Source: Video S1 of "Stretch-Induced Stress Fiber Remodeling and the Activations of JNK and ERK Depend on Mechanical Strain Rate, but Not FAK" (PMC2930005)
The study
The authors culture cells on elastic silicone membranes, apply different patterns and rates of stretch, and examine actin stress fibers, cell spreading and MAPK signalling, guided by a mathematical model of stress fiber strain.

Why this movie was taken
It is the 1 Hz condition of a live-imaging comparison of cyclic equibiaxial stretch (10%, equal in all directions of the membrane plane) at two frequencies; the other is 0.01 Hz. The cells are human U2OS osteosarcoma cells stably expressing GFP-actin, shown in greyscale in a single panel. GFP-actin localizes to stress fibers and also gives some diffuse fluorescence throughout the cytoplasm. Imaging is laser scanning confocal with a 60x water-dipping objective at 37°C. The first image (0 min) was taken immediately before cyclic stretch began; later images were taken every 5 min, up to 60 min on the printed clock (13 frames). For each image, stretching was paused for about 30 s to refocus, with the membrane unstretched. No scale bar is visible in the frames shown.

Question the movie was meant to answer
Do cell spreading area and stress fiber organization change during cyclic equibiaxial stretch at 1 Hz, and if so, how and when?

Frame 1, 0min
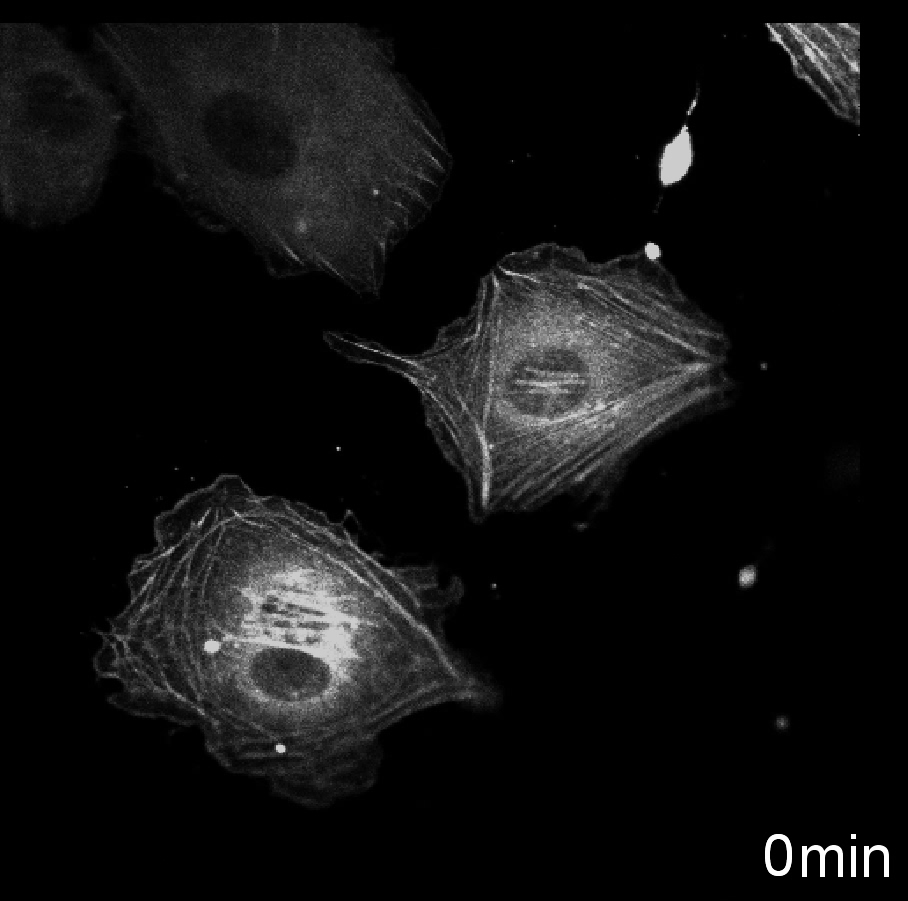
These U2OS cells are at rest on an unstretched membrane, spread and holding themselves under their own tension. Their stress fibers are bundles of actin filaments, known from other work to be crosslinked by α-actinin, contracted by non-muscle myosin II and anchored through focal adhesions to the substrate. Contraction against these anchors sets fiber tension, while actin polymerization pushes the margin outward, and spread area reflects the balance.

GFP-actin shows that architecture in the two brightest cells. The more angular one has thick bundles converging on its corners, where adhesions probably lie, with inward-curving edges between some of them, a narrow process, and a few fibers crossing the nucleus. The other has long bundles along its flank, a mesh of finer fibers on the opposite side, and thin, scalloped margins that look like lamellipodia or ruffles. Its strong signal beside the nucleus mixes coarse bundles with diffuse actin in thicker cytoplasm. The dimmer neighbours probably express less GFP-actin, though short fibers are visible at one cell's edge.

Equibiaxial stretch offers no in-plane direction of low strain, so fibers cannot escape by reorienting. The test is whether 10% strain every second outpaces their ability to relax or remodel, and whether the cells retract, reinforce or adapt.

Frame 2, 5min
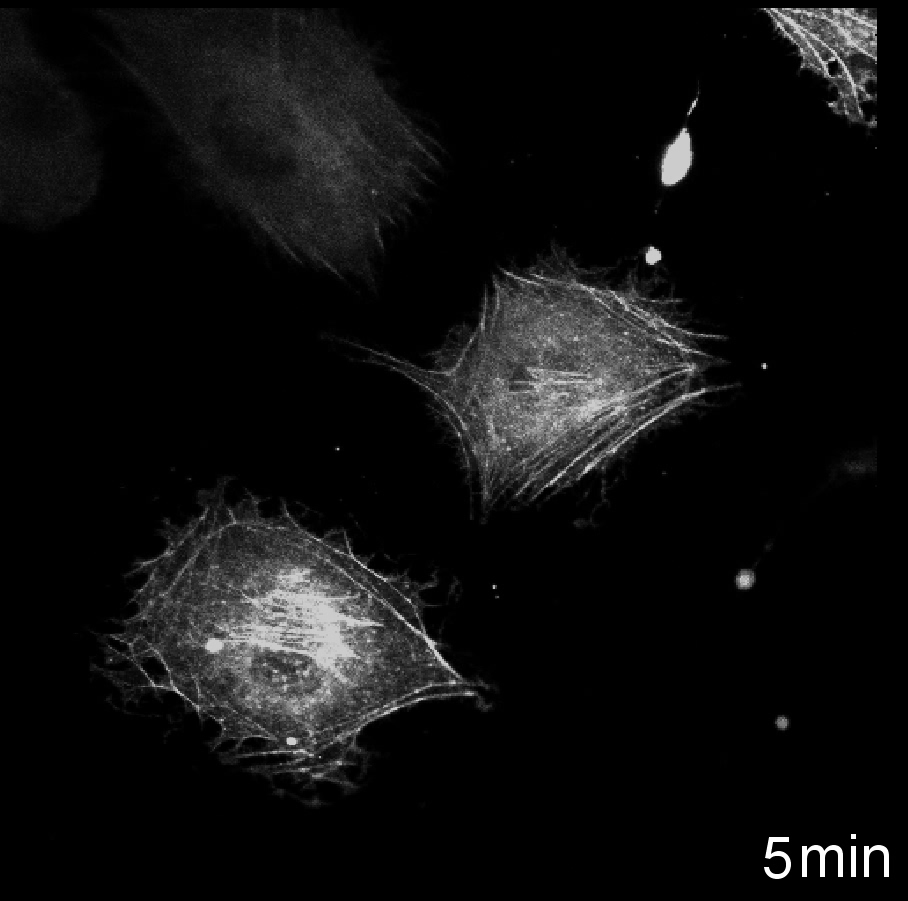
The cells have pulled in their thin margins within the first 5 min of 1 Hz stretch, while their main anchorage points have largely held. Both bright cells had continuous lamellar sheets; these are now fringes of fine, sometimes branched strands, probably retraction fibers still stuck to the membrane. Each has lost about 15% of its spread area. The angular cell's process has thinned to slender strands, the dim neighbour's smooth margin has become spiky, and the cell at the field's corner has holes near its edge, so the response is shared.

Stress fibers respond unevenly. Long flank bundles and corner-to-corner fibers persist, but the angular cell's thick bundle beside the nucleus has largely faded, and the other cell's fine mesh is sparser. The nuclei look less distinct while the peripheral fibers look crisper, suggesting a focal plane nearer the membrane. Brighter fibers are therefore not evidence of reinforcement, but the faded bundle is more likely a real loss.

Probably each rapid stretch raises actomyosin tension faster than fibers can relax, tipping the balance from protrusion to retraction; mechanical disruption of weakly attached lamellae could contribute.

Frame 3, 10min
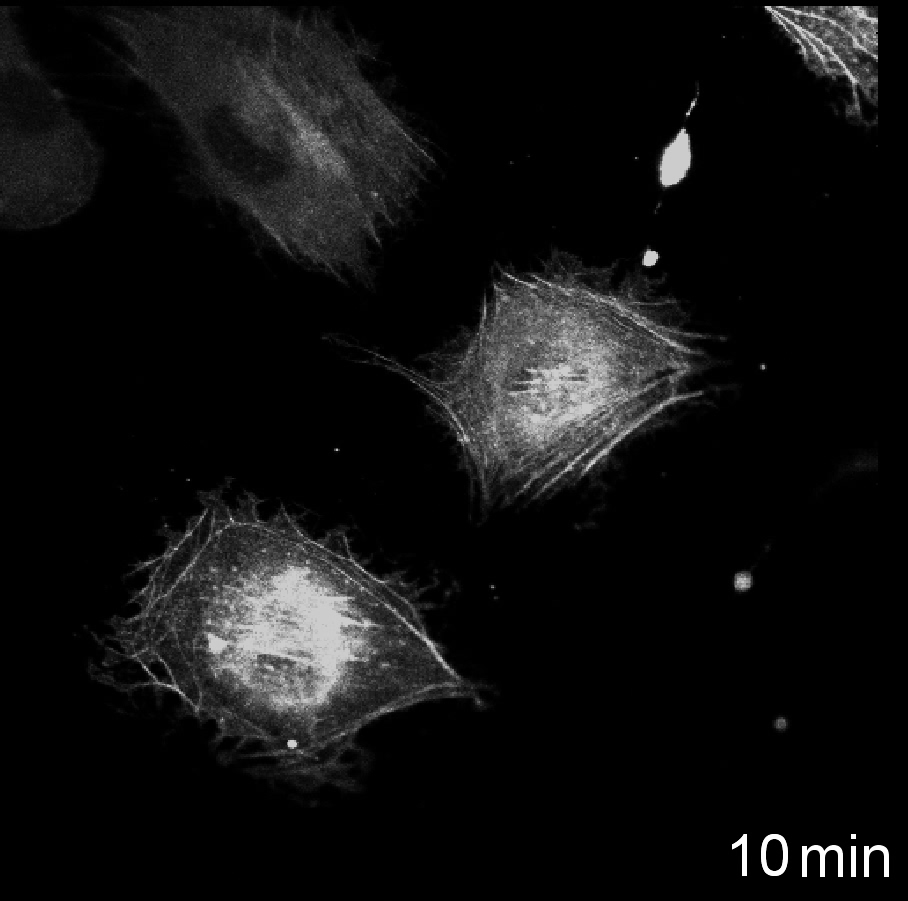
The two bright cells have nearly stopped pulling in, but the response has not ended everywhere. Their abrupt early retraction gives way to a loss of only a few percent more area over the next 5 min, with tapered corners, the slender process and most retraction fibers still in place. The adhesions at the main corners are therefore probably still carrying load, and the first response was mostly a loss of thin, weakly held lamella. The corner cell is slower: the sheet beyond its edge bundles keeps withdrawing, leaving a drawn-out strand.

The peripheral stress fibers keep their directions, as expected when no in-plane direction is spared, though the angular cell's flank bundles look fewer and fainter. In both bright cells GFP-actin takes a larger share of the cell's signal over the nucleus than at the start, and the dim neighbour gains a bright central streak along its long axis. Contraction could be thickening the cell centre, or actin could be assembling there. A higher focal plane would also brighten the centre and dim basal fibers, so neither reinforcement nor disassembly is established.

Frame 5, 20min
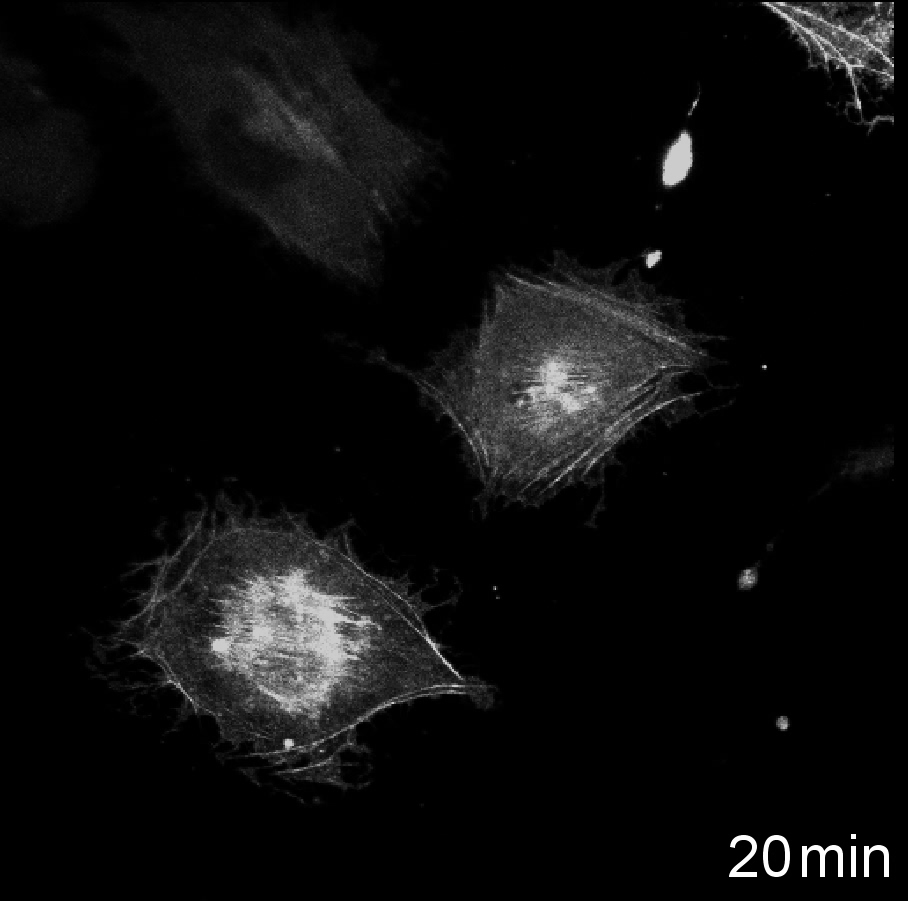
The two bright cells are holding their shape under continued stretch, with slow trimming at the edges rather than a second collapse, and they keep nearly the same outlines, corners and retraction-fiber fringes. The corner cell instead keeps retracting: the lamella outside its edge bundles has withdrawn, leaving a thick strand stretched to an old attachment. Cells under the same stretch thus differ in how long retraction lasts, perhaps because their adhesions differ in strength.

The far part of the angular cell's process fades progressively, perhaps as its actin is lost or withdrawn. However, the dim neighbour on that side also fades, so local defocus could explain both. Long peripheral bundles persist without rotating, and the lower cell's bundles still converge on its tapered corner, suggesting that the adhesions there still bear tension. The finer mesh at its opposite end looks sparser, which would fit selective loss of weaker fibers, though focus again limits that reading.

Around the angular cell's nucleus, bright GFP-actin is now a compact patch, but the whole cell is dimmer. Relative to total cell signal, actin over the nucleus stays about one and a half times its starting level in both bright cells. The central enrichment has therefore lasted through a change in detection, which favours real thickening or assembly over a passing focus effect.

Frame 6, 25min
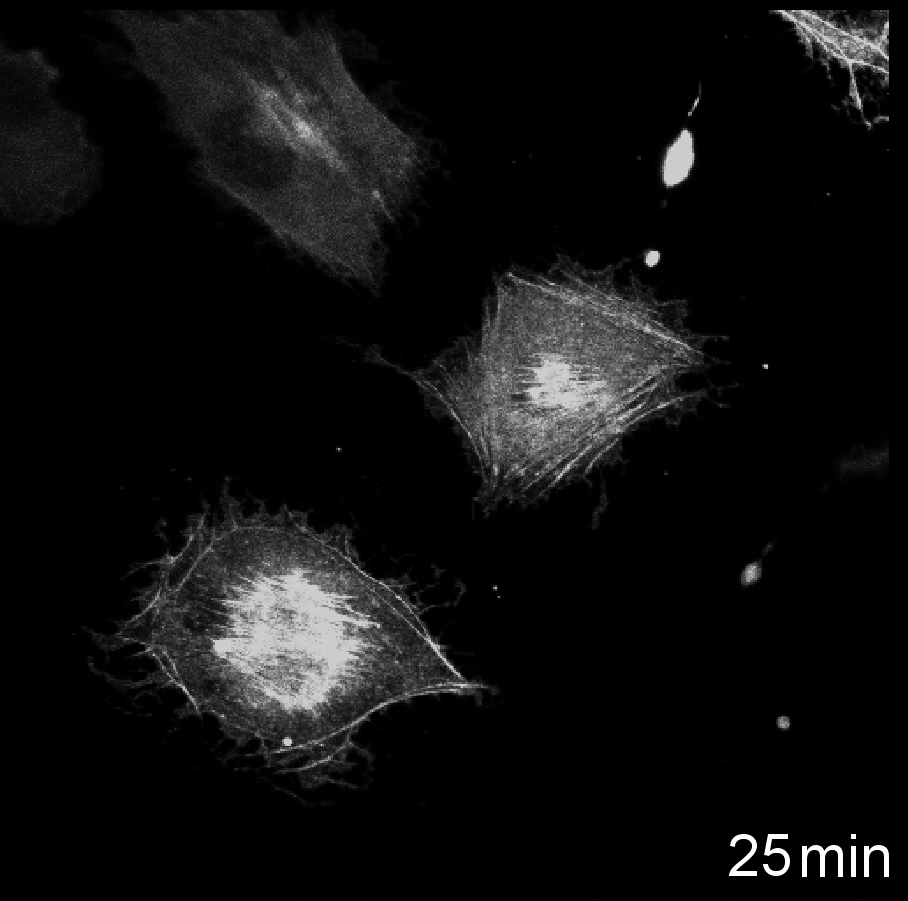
The two bright cells keep their reduced spread area and peripheral anchorage: after 25 min of stretch, both retain nearly the same outlines, tapered corners and retraction-fiber fringes. Only fine edge strands shift slightly, with no clear re-spreading. Retraction and anchorage are probably close to balanced, with protrusion still weak. The corner cell still draws back slowly, so that balance is not yet shared by all.

Stress fibers in the angular cell look more numerous, with parallel bundles along its flank and finer ones running toward the corner near the process. Many follow directions already present, so these are probably persisting fibers seen better rather than a new array. The dim neighbours also brighten and sharpen, which favours a focus or detection change over reinforcement. The fading of the neighbour and process noted at 20 min was therefore probably mostly defocus; the slender process is still attached.

The perinuclear GFP-actin is brighter in both bright cells, in step with the rest of each cell. Its fringing streaks recur in the same places as at 20 min and slope differently in the two cells, so they are probably actin fibers over or beside the nucleus rather than motion artifacts. Whether they were newly assembled cannot be told from one optical plane.

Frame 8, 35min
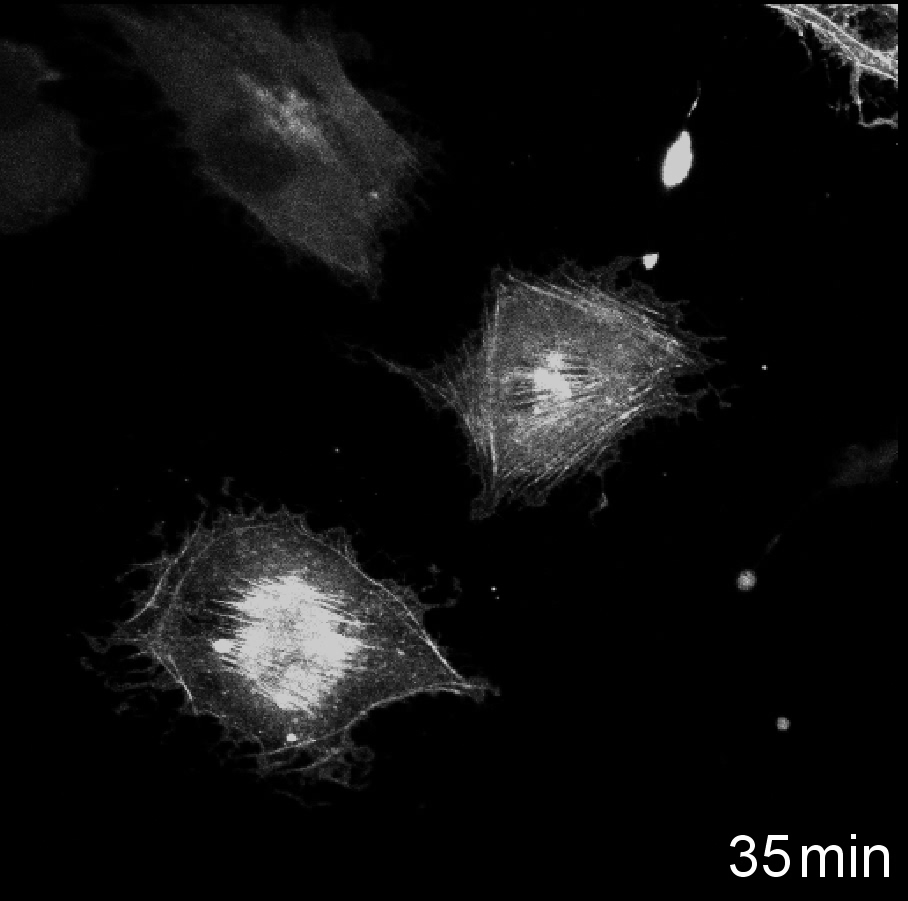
The two bright cells hold their reduced spread area while the stress fibers inside that nearly fixed outline keep being remodelled. Both keep their tapered corners, and their retraction-fiber fringes shift only slightly, so 35 min of stretch has brought them neither re-spreading nor a second retraction. The corner cell, by contrast, has drawn its edge back further, losing about a quarter of its remaining visible area since 25 min and leaving strands fixed to the membrane.

In the angular cell, the coarse, separate flank bundles now look finer and more closely spaced, while the bundle along the side facing its process is straighter and more distinct. The curved bundle at the base of that process has broken up into thinner strands. In the lower cell, the paired flank fibers near the tapered corner have become nearly a single line. Directions are kept, so this looks like splitting, merging and turnover along existing lines of tension, probably because repeated overstrain breaks down bundles while myosin and the anchors rebuild them.

The dim neighbour's central fibers have blurred into a diffuse patch. Disassembly could do this, but the patch keeps its share of the cell's actin signal, so a small change in focus is likelier; focus also limits how far thinning can be read as actin loss.

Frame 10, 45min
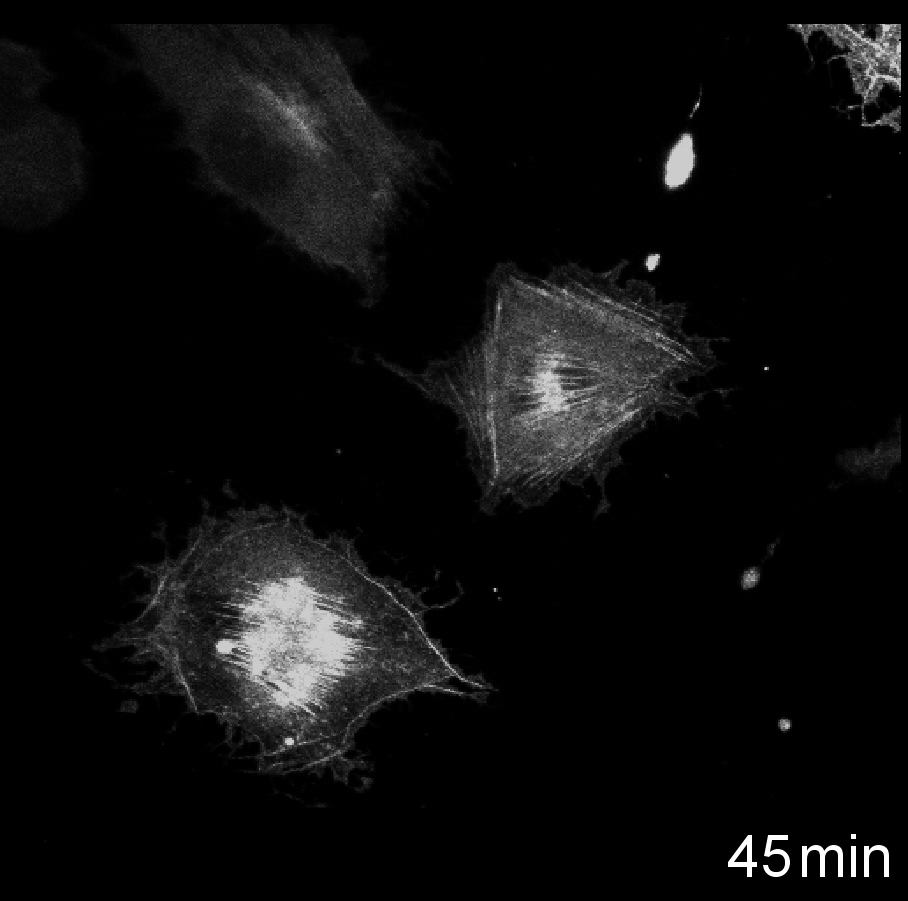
The two bright cells keep their reduced spread area and main corners, while the cell at the field's corner goes on retracting and reorganizing its edge. Its margin draws back mostly between 35 and 40 min. Between 40 and 45 min the outer of its two coarse edge bundles gives way to a knotted actin mesh, and a thin sheet spreads along the strand it left behind. An overstrained bundle may have broken or lost an anchor and recoiled, though only part of the cell is in view and a focus change could contribute.

In the lower cell, the bundle along its concave lower edge weakens and the arcs at the end opposite the tapered corner fade, while that corner splits into two prongs, probably as actin or adhesion is lost between two anchored bundles. The angular cell keeps its straight bundle facing the process, but its lower flank bundles become less distinct. Faint sheets now fill parts of its fringe between retraction fibers, possibly a weak return of protrusion, without real re-spreading.

The dim neighbour's central fibers are a distinct streak again, so their blurring at 35 min was not lasting disassembly.

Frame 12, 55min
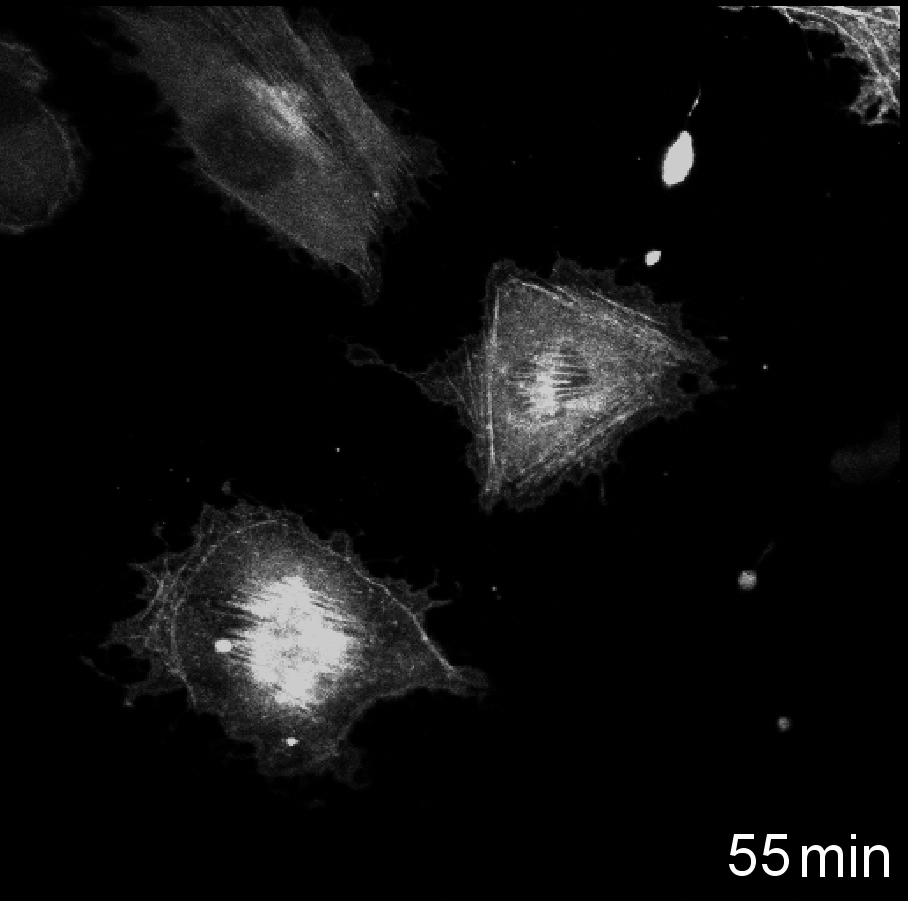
The bright cells begin to extend thin lamella into gaps between edge anchors, a modest return of protrusion mostly between 50 and 55 min, after a slow loss that brought them to their smallest area at 50 min. In the angular cell, the notch at its far corner, until now bounded by slender strands, becomes a hole enclosed by a broad actin-containing rim, and sheets fill more of the fringe. Branched actin polymerization probably drives this filling as retraction weakens. The measured gain is only one or two percent of the original area, and a focal change could also reveal thin lamella, though it explains the widened rim less well.

The lower cell's two prongs look like one blunt lobe, but its bundles blur on that side, as they did at 15 min. Defocus is therefore a likely cause, and the fading of its lower arcs and flank bundle cannot be read firmly as loss of tension. The angular cell keeps its main fibers.

The corner cell is still retracting: about two fifths of its remaining visible area goes, nearly all between 45 and 50 min. Long bundles again run along its new edge, so it retains contractile fibers as its margin withdraws.

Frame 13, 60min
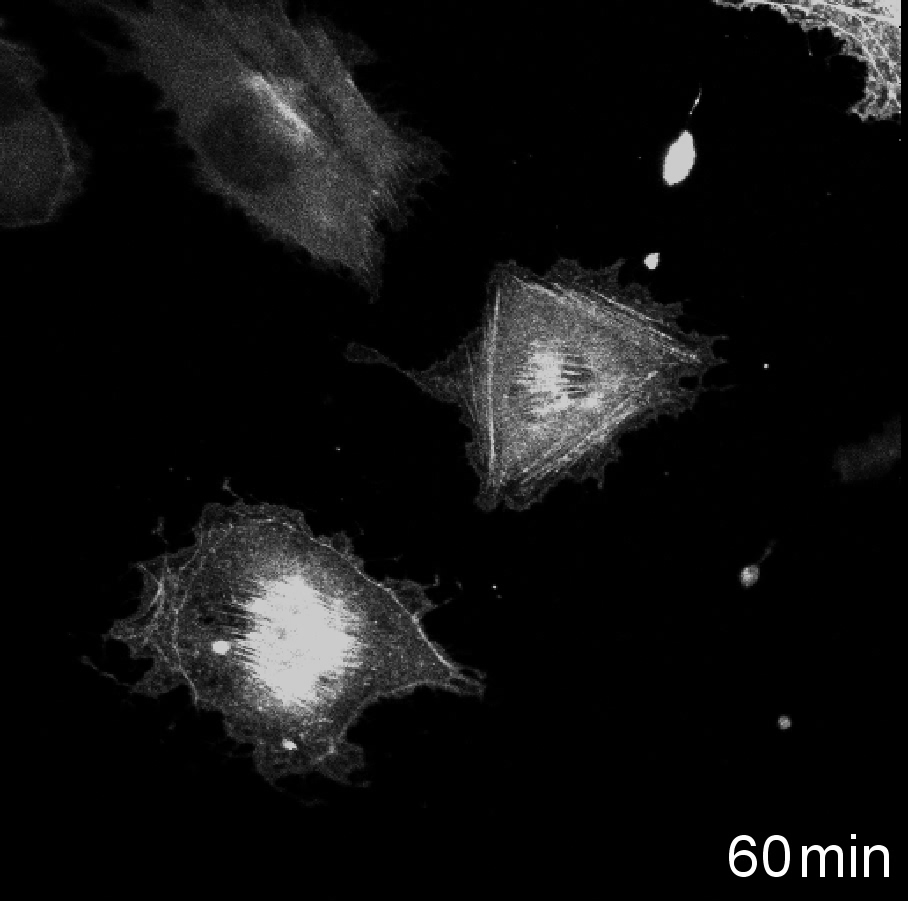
The bright cells end the hour spread over only about three quarters of their starting area, with main anchors intact and thin lamella both gained and lost at the edge. The angular cell's far-corner hole stays enclosed and becomes smaller, although the outer rim beyond it thins to strands. Sheets persist along its lower flank, and the lower cell has a sheet where curved fibers ran at its lower margin. Its prongs are resolved again with gaps between them, so the blunt lobe at 55 min was probably mostly blur. Protrusion is therefore local, with a slight net gain, probably because new lamella adheres too weakly to advance far against continued stretch and contraction.

The angular cell's stress fibers persist along all three sides, and its lower-flank bundles look more distinct, so their dimming at 45 min was not lasting loss. The corner cell holds its strongly withdrawn edge, with bundles within a mesh. The dim neighbour keeps its central streak along its long axis.

Overall, 1 Hz stretch brought rapid early retraction in the bright cells, prolonged retraction in the corner cell, a lasting rise of GFP-actin over the bright cells' nuclei, and fiber remodelling along largely fixed lines of tension, without lasting re-spreading or clear fiber reorientation.

